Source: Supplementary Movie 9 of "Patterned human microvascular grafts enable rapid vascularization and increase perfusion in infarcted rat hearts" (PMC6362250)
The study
The authors build human heart-tissue grafts in collagen gel, with or without a pre-patterned channel network that can be perfused, and compare them in culture and after implantation on injured rat hearts.

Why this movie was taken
It shows the non-patterned control cardiac construct (SA, "self-assembled") after 4 days of culture, before implantation; a companion movie shows the patterned type. The gel (6 mg/mL collagen) was seeded with cardiomyocytes and endothelial cells, both derived from RUES2 human embryonic stem cells, and human bone marrow stromal cells (HS-27a), at 4:1:1. The cardiomyocytes were harvested at differentiation days 29–31. SA constructs have no patterned channels. Single panel; it looks like transmitted light with no fluorescent marker, though the imaging mode is not stated. There are no labels, clock or scale bar; frame interval, playback speed and magnification are not given. The paper does not identify the darker patches or the round objects in view.

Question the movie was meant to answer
What is the condition and activity of the cells in this construct at the end of culture, and does anything change over time?

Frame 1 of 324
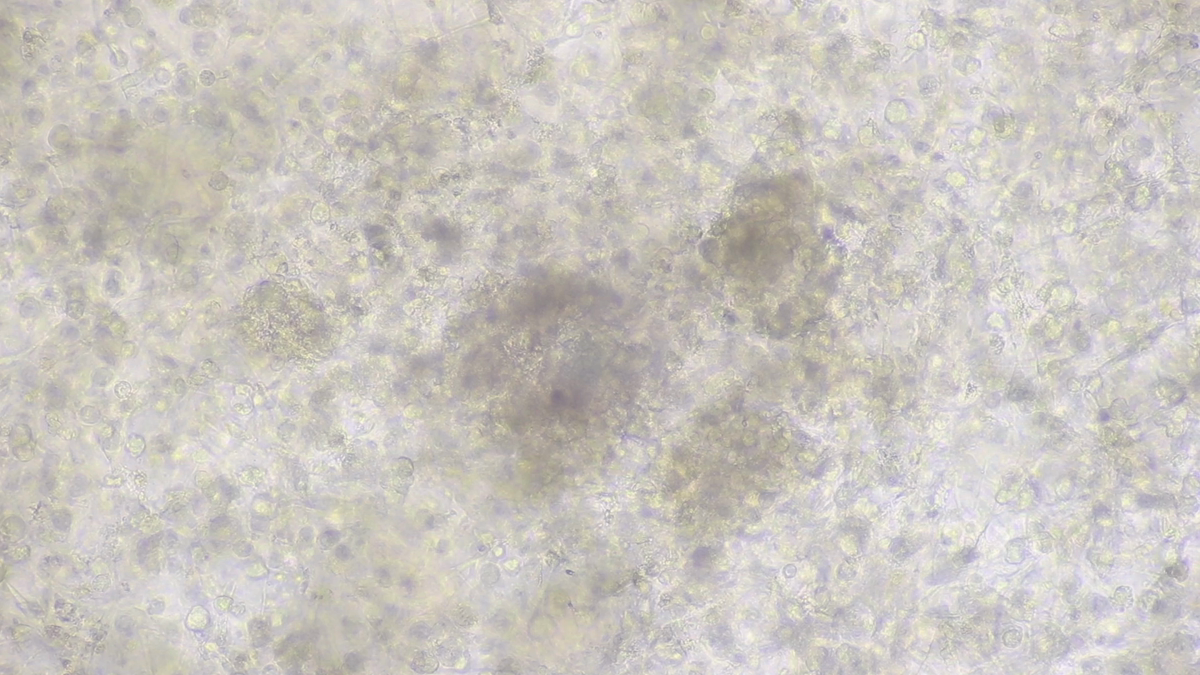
This graft is an early, unpatterned heart tissue in which three human cell types share a collagen gel. The cardiomyocytes, the majority, would contract when an action potential lets calcium in, the sarcoplasmic reticulum releases more, and myosin pulls on actin. Cells joined by gap junctions can pass that excitation on and beat together, while isolated cells beat alone or stay quiet. Endothelial cells can assemble into cords and tubes, and stromal cells support them and remodel the collagen. With no built-in channels, the cells here depend on diffusion from the medium and on whatever vessels they assemble themselves.

After four days the cells remain unevenly organised. Many are still rounded and separate in the gel, while others appear packed into several dense, granular clusters that absorb and scatter more light. These are probably cardiomyocyte-rich aggregates, formed by cell adhesion and compaction or carried over as clumps at seeding; dying cells and debris could also contribute. A few thin processes between cells suggest spreading stromal or endothelial cells, but no continuous vessel network is evident in this plane. Rounding alone does not show death, and a still frame cannot show beating. The test is whether clusters shorten and relax rhythmically, and whether neighbours move in step.

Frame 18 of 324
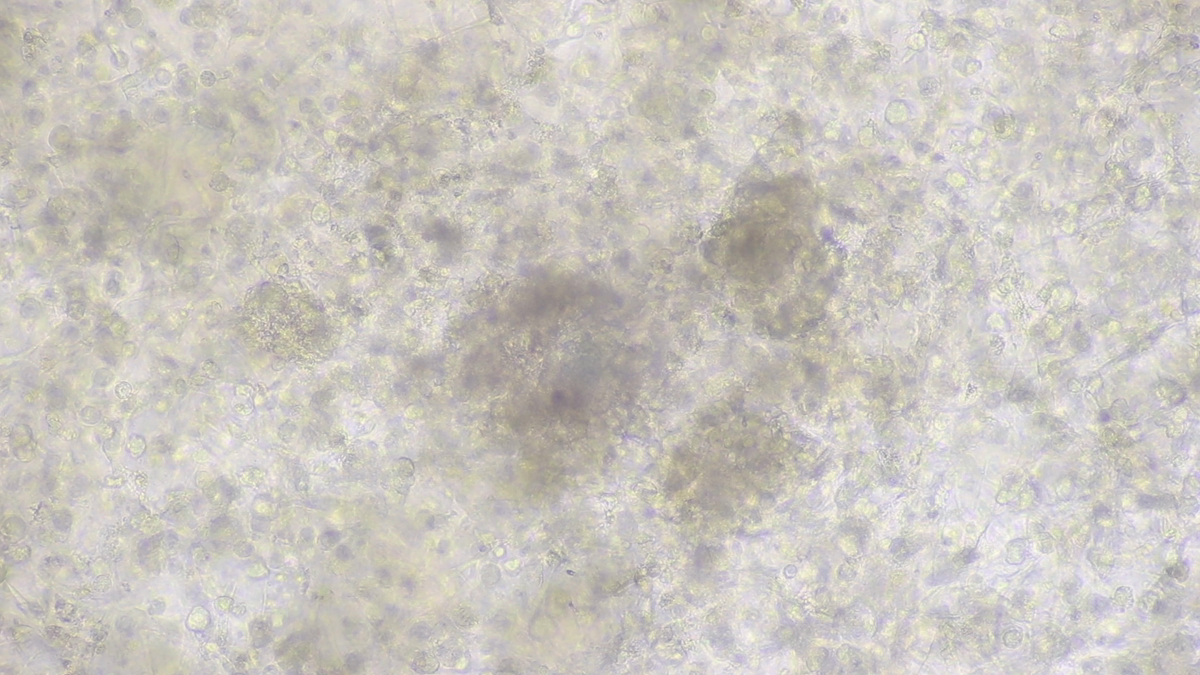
The clusters are already beating, and they do so one after another. The small set-apart cluster draws in from about frame 2, is tightest near frame 10 and is almost fully relaxed by frame 18. The lower cluster beside the largest aggregate follows from about frame 6, peaks near frame 15 and is just starting to let go, while the upper cluster is about halfway into its own shortening by frame 18. Shortening and release within about 17 frames, confined to packed masses, fits cardiomyocytes: calcium enters, myosin pulls, then calcium is cleared and the tissue recoils. Migration or gel compaction would not reverse like this.

A faint, out-of-focus patch beyond the set-apart cluster also settles over the first dozen frames, probably the end of a contraction that began before the movie.

The staggered starts mean this is not one coordinated tissue beat. Either excitation passes slowly between clusters, or each has its own pacemaker; one cycle cannot tell these apart. The separate round cells show no shortening of their own so far, which does not tell us whether they are alive.

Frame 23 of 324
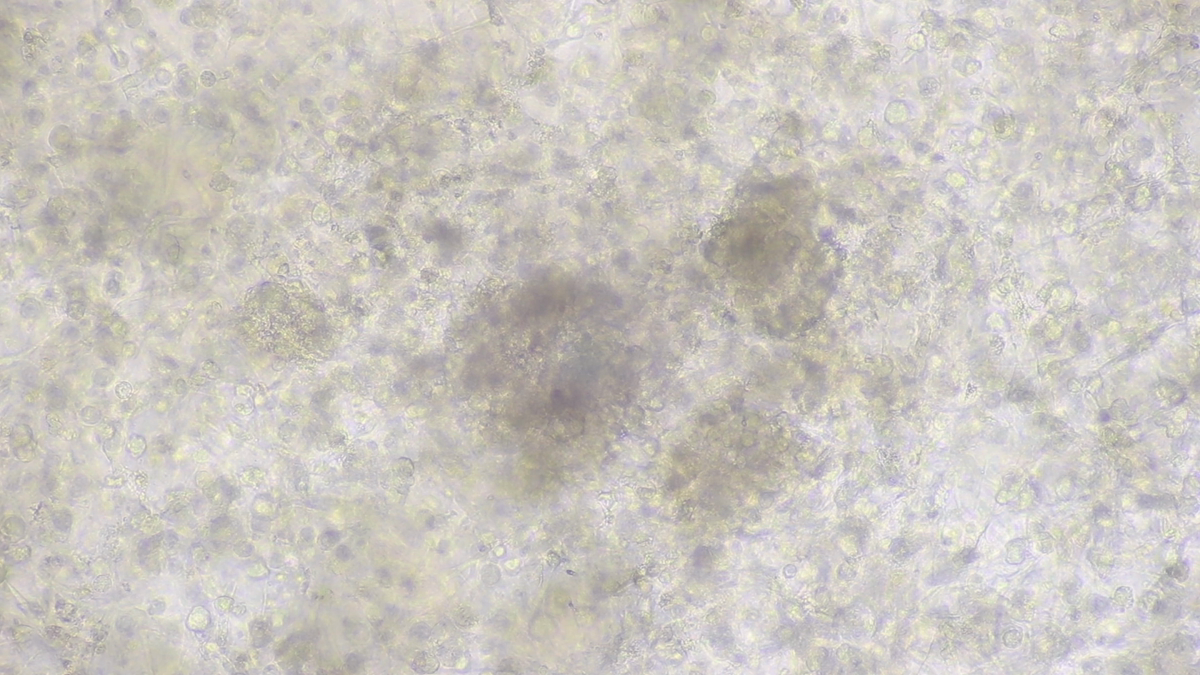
The largest aggregate contracts now, together with the upper cluster, while the lower cluster relaxes. From about frame 18 the largest aggregate draws in, and by frame 23 it is close to its tightest; the upper cluster, which started a few frames earlier, is also near its peak. The lower cluster has almost returned to its resting outline. These are strong, reversible contractions, so the dense dark core of the largest aggregate does not mean that its cells are inactive.

The collagen and the round cells around the largest aggregate shift slightly toward it from several sides, so its cardiomyocytes pull on the matrix well beyond the cluster. That pull is passive for those neighbours, but it could stretch nearby muscle cells and help to trigger or disturb their beat.

The largest aggregate starts about 12 frames after the lower cluster, roughly two thirds as long as one whole contraction. In well-coupled heart muscle, excitation crosses so short a distance in a small fraction of a twitch. The delay therefore implies very weak coupling between clusters, or separate pacemakers that happen to fire in turn.

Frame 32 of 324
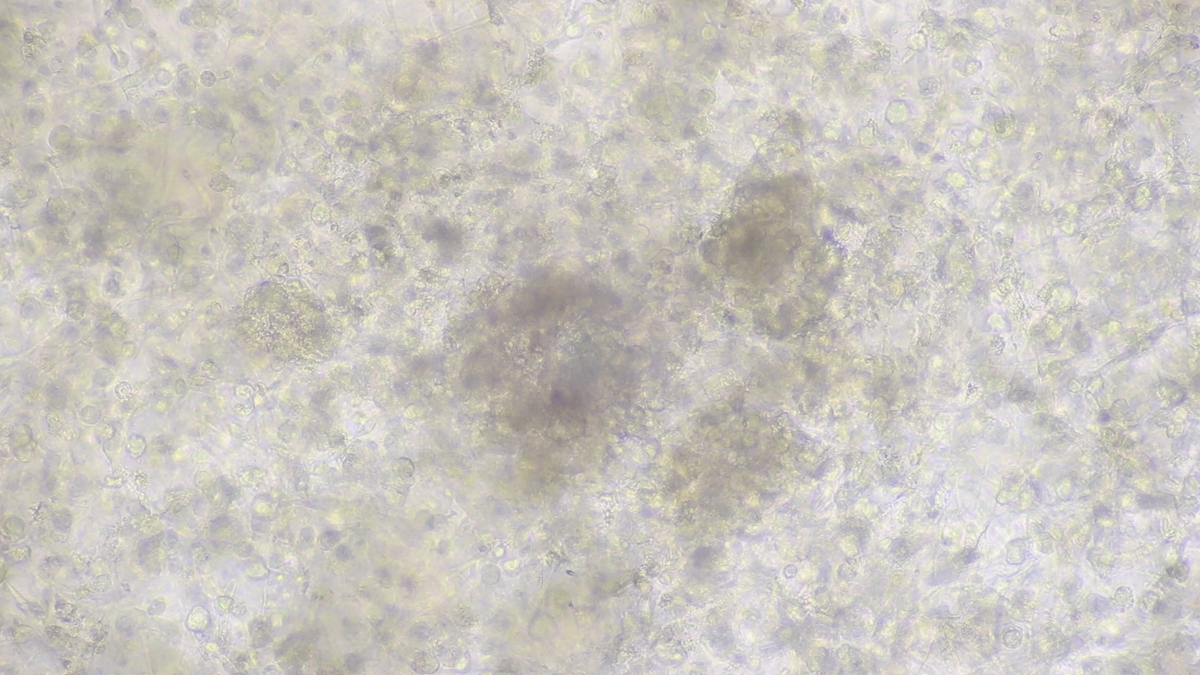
The upper cluster and the largest aggregate relax, completing the first round of beats. Both are tightest near frames 24 to 25; by frame 32 the upper cluster has recovered about three quarters of its shape and the largest aggregate more than half. The collagen and round cells that were drawn toward the largest aggregate move back with it. Such recoil is expected once calcium is pumped out of the cytosol, myosin lets go of actin, and the stretched matrix and neighbouring cells restore the resting shape.

The lower and set-apart clusters, which contracted earlier, stay relaxed. All four clusters have therefore now gone through shortening and release within one round, in a staggered order.

Far out in the gel, beyond the upper and lower clusters, a small group of cells also begins to shorten from about frame 23. It is too far away and too late to be simply tugged by the others, so it is probably a separate nest of cardiomyocytes with its own pacemaker. Contractile cells are thus more widely scattered than the dense clusters alone suggest.

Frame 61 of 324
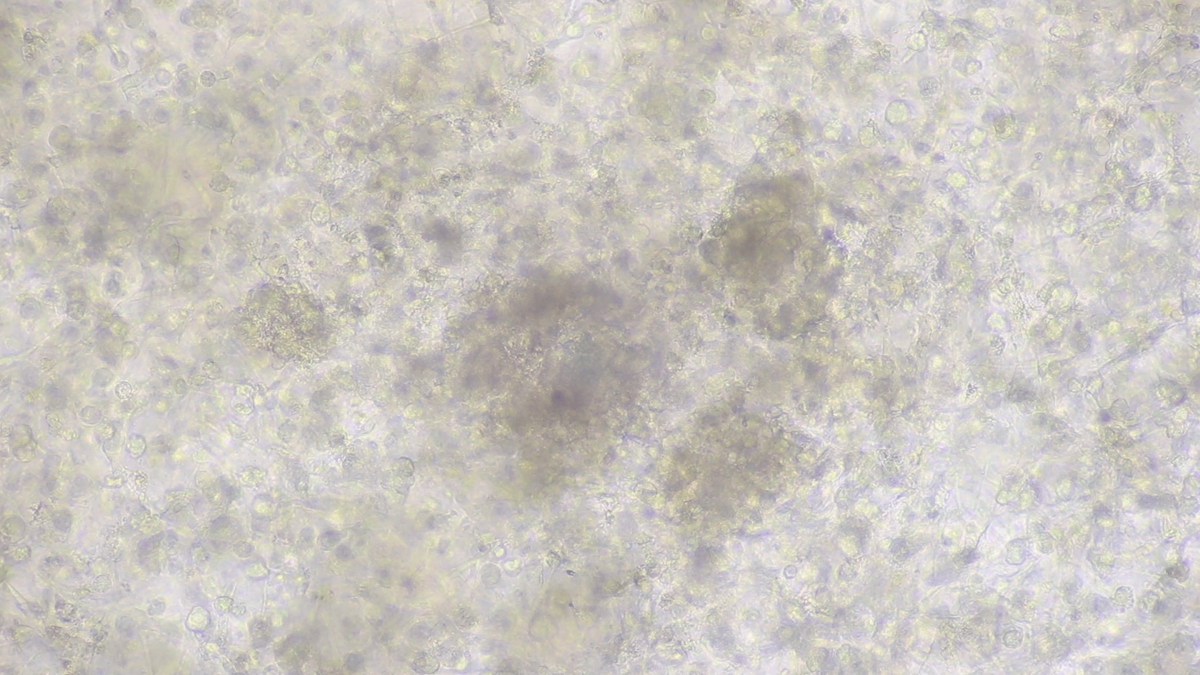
The set-apart and lower clusters start a second beat after a true rest. The upper cluster and the largest aggregate finish relaxing by about frame 36, and the remote group of cells in the gel lets go around frame 45. The four clusters then keep their resting shape until about frame 55. The set-apart cluster begins to shorten first and is almost at its tightest by frame 61; the lower cluster starts about two frames later and is three quarters of the way there. Rest, with calcium low and pacemaking cells drifting toward threshold, then fast shortening, is the pattern of spontaneously beating muscle.

From the starts of their first beats, about 51 to 53 frames have passed in both clusters, so both have a similar pace. The order is also the same as before, with the set-apart cluster slightly ahead.

Two faint, out-of-focus patches below the largest aggregate contract at almost the same moment, although they did not do so in the first round. They may be deeper cardiomyocyte nests that respond to only some beats. Shared excitation would explain the joint start, but two rounds do not exclude coincidence.

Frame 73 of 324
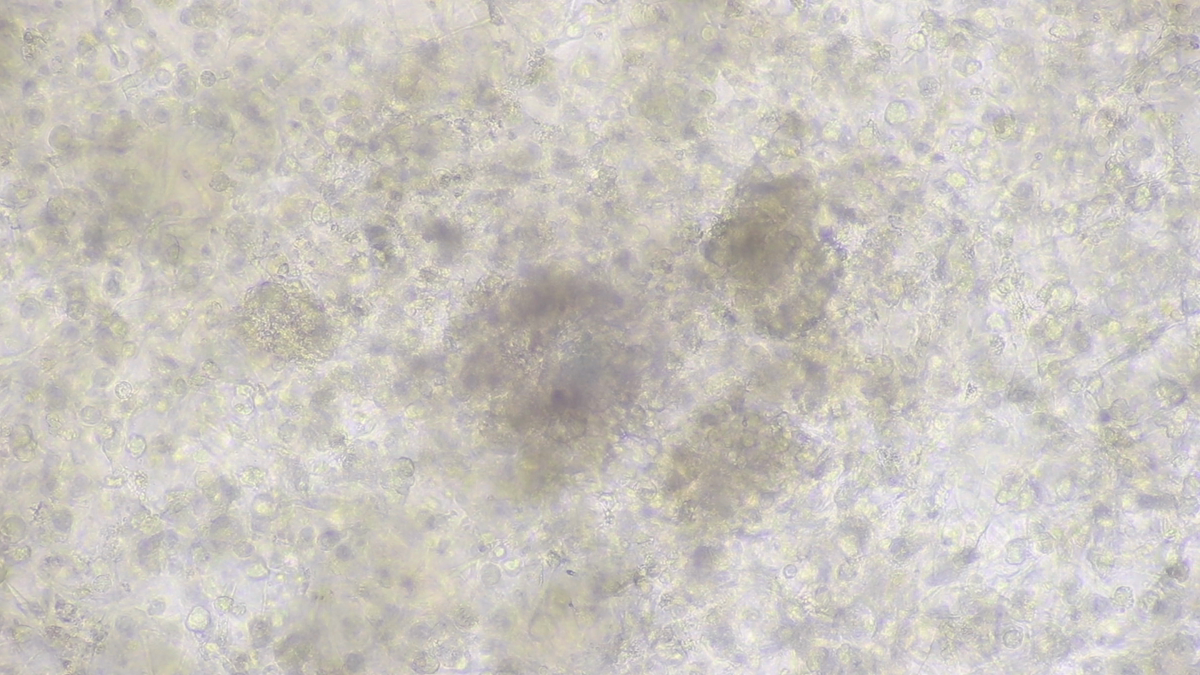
Contraction passes from the lower and set-apart clusters to the upper cluster, and then to the largest aggregate. The set-apart cluster peaks near frame 62 and the lower cluster near frame 66; both are largely relaxed by frame 73. The upper cluster begins about frame 66 and is almost at its tightest by frame 73, with its edge facing the largest aggregate drawn in. The largest aggregate starts near frame 71 and is about halfway through its shortening.

This repeats the first round: lower cluster, then upper about 9 frames later, then the largest aggregate, this time about 14 frames after the lower one. A repeated sequence favours some influence passing between these clusters over unrelated pacemakers. Poorly coupled bridging cells could delay excitation; in culture, fibroblasts inserted between cardiomyocytes slow propagation (PMC3123623). Stretch is another candidate, because the lower cluster's contraction visibly pulls the near margin of the largest aggregate before that aggregate fires.

The two faint patches below the largest aggregate remain contracted, so their beats last longer. Slower calcium clearance or cells firing in turn could prolong them.

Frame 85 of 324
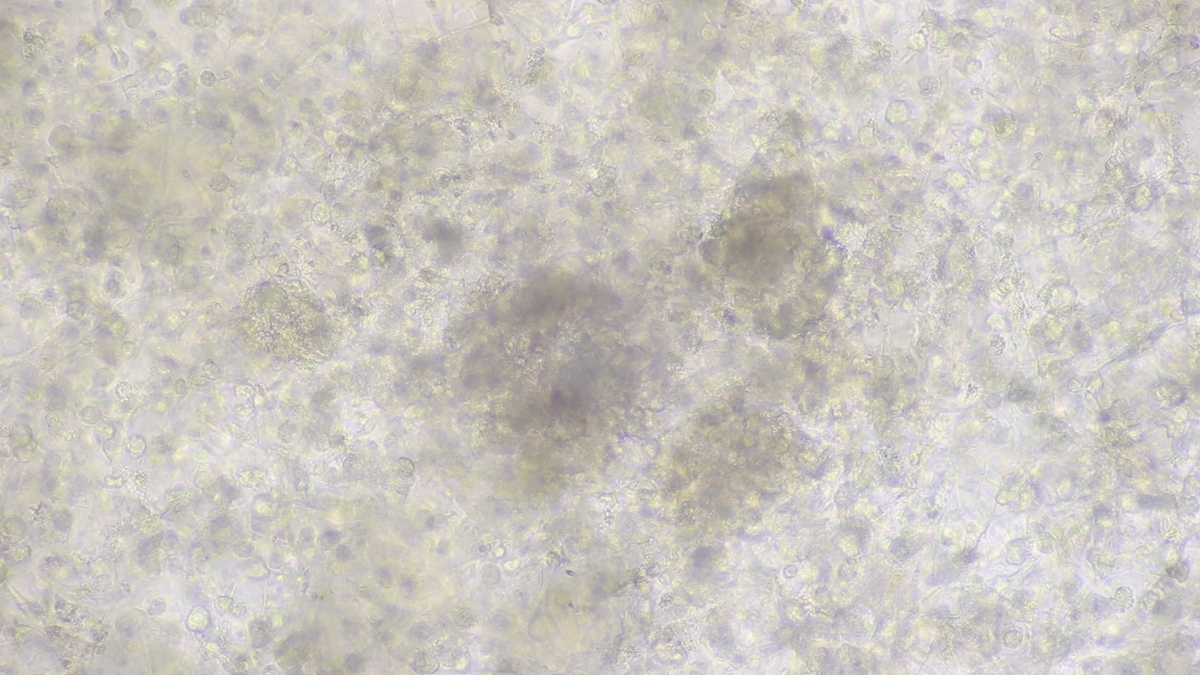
The upper cluster relaxes while the largest aggregate goes through the peak of its second beat. The upper cluster is tightest near frame 75 and has mostly recovered by frame 85, its rounded lobe facing the largest aggregate distinct again. The largest aggregate is tightest near frame 79 and is about half relaxed at frame 85. There is one smooth beat in each, with no second twitch.

The collagen and round cells around the largest aggregate are again drawn toward it and start to return. The already relaxed lower cluster is pulled toward the aggregate as well, so some movement in a cluster is passive. It is distinguishable because the whole margin shifts toward the neighbour without drawing in.

The two faint patches below the largest aggregate also let go by about frame 82. Their contraction lasted roughly 26 frames, against 17 to 20 in the four clusters.

Every cluster has now completed two beats in the same staggered order. The activity is therefore repeated muscle contraction that spreads or is relayed from cluster to cluster, rather than a single tissue-wide beat.

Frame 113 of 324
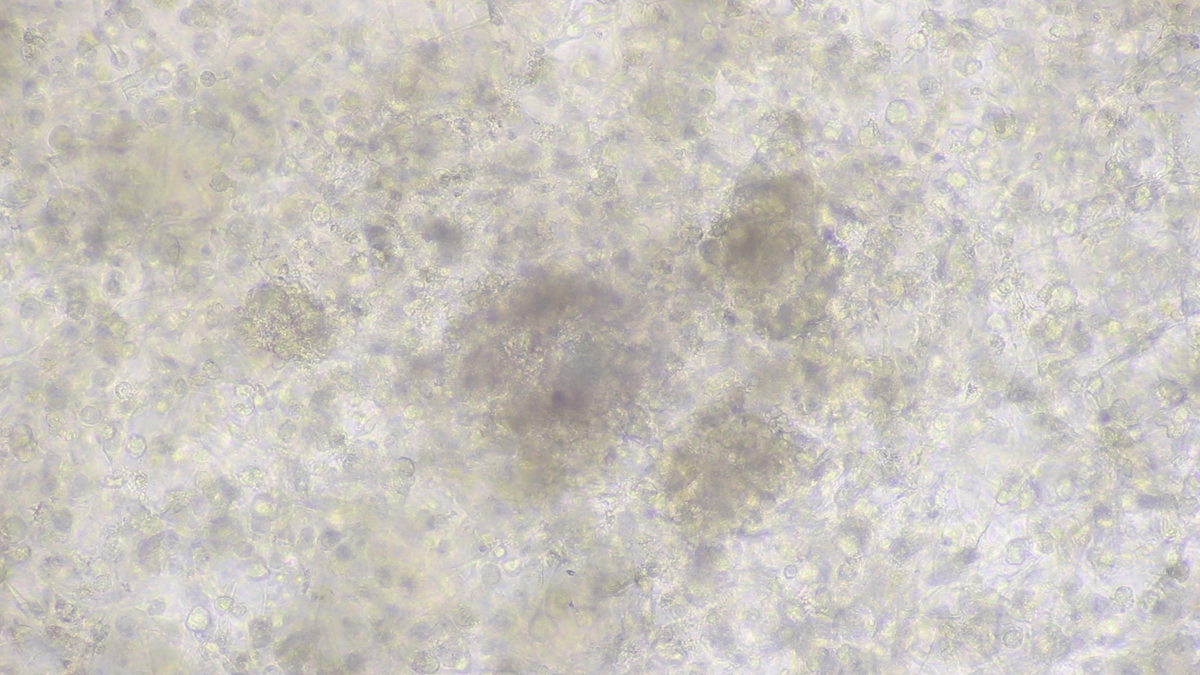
After a rest, the lower cluster leads the third round of beats and the set-apart cluster follows. The largest aggregate completes its relaxation by about frame 89, and the four clusters then hold still until frame 105. The lower cluster begins to shorten there and is at its tightest by frame 113. The set-apart cluster starts about three frames later and is close to its peak.

Their order has reversed: in the first two rounds the set-apart cluster went first. If one cluster simply drove the other, the lead should not switch. They more likely have separate pacemakers with similar periods, here about 48 and 53 frames, perhaps nudging each other's timing, or share a source whose exit path varies.

The two faint patches below the largest aggregate do not join this beat, having joined the last. The faint patch beyond the set-apart cluster starts to tighten from about frame 111, and small, isolated sites elsewhere in the gel shorten in turn on their own schedules. Scattered cardiomyocytes therefore seem to be alive and excitable well outside the dense clusters. The upper cluster has not yet begun.

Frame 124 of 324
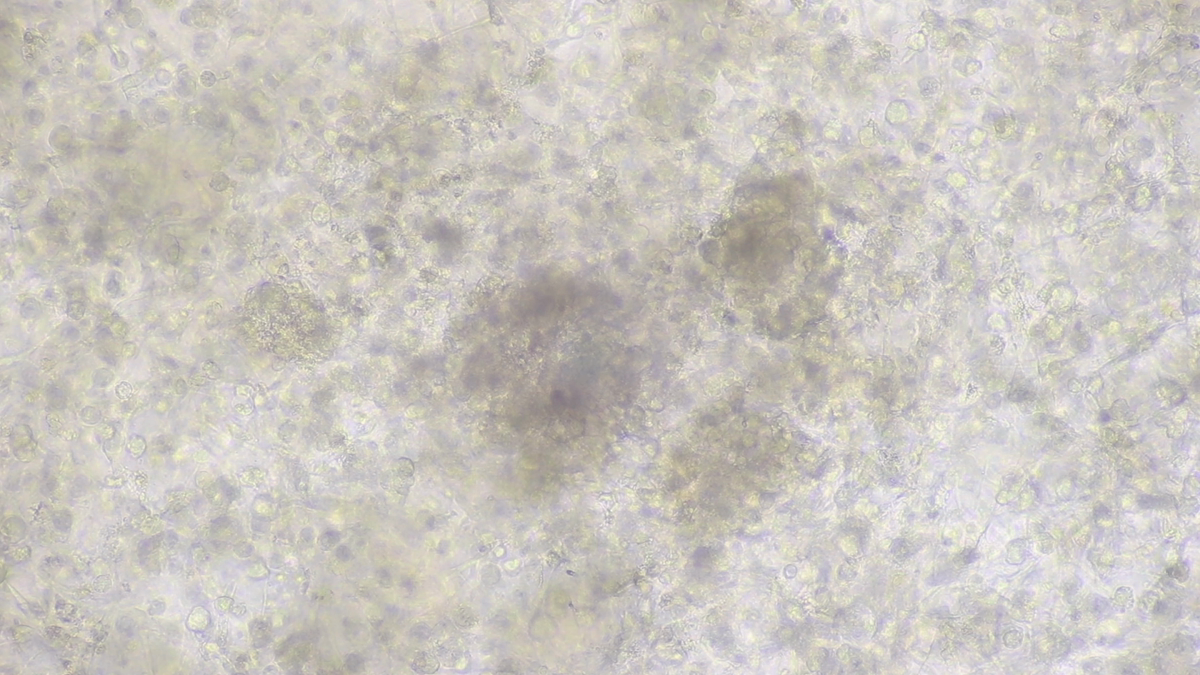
The largest aggregate contracts while the lower and set-apart clusters relax, and the upper cluster misses its beat. The lower cluster is almost back to rest by frame 124, and the set-apart cluster, tightest near frame 116, has mostly recovered. The largest aggregate starts about frame 121 and is roughly two thirds shortened, 16 frames after the lower cluster began. In the first two rounds the upper cluster had fired about 9 frames after the lower one, but here it stays at rest.

The missed beat shows that the upper cluster is not a necessary relay: the largest aggregate fires without it. A dropped beat with its neighbours still active is what a weak electrical connection would give, if too little current arrives to bring the cluster to threshold. A pacemaker in the upper cluster that was not yet ready would look similar.

The faint patch beyond the set-apart cluster reaches its own peak near frame 122. It has not beaten since the movie began, so it is much slower and probably independent. Two more small sites far from the clusters begin to shorten as well.

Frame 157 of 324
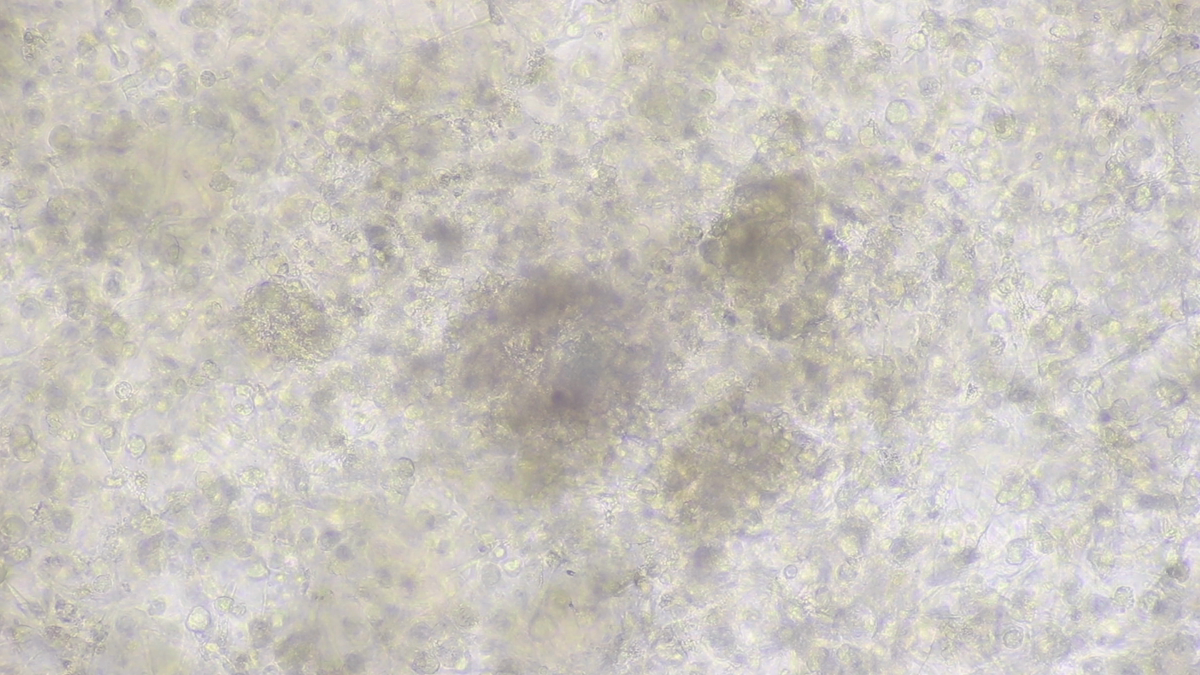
The largest aggregate completes its beat, the clusters rest, and a fourth round begins at the end. The aggregate is tightest near frame 129 and relaxed by about frame 140, drawing the surrounding collagen and round cells inward and releasing them. The upper cluster never shortens in this round. It only shifts slightly as the largest aggregate pulls on it, and that stretch did not make it fire, which weakens a simple mechanical trigger for this cluster.

Meanwhile the faint patch beyond the set-apart cluster relaxes, and several small sites far out in the gel contract and release on different schedules. Some are only about one or two cells across. Separate cells are thus not all silent; isolated cardiomyocytes in this collagen can pace themselves.

By frame 157 the lower cluster is about halfway into shortening, some 50 frames after its last start. The set-apart cluster and the two faint patches below the largest aggregate are only beginning. The lower cluster again leads the set-apart one slightly, so the reversal of their order in the previous round has held.

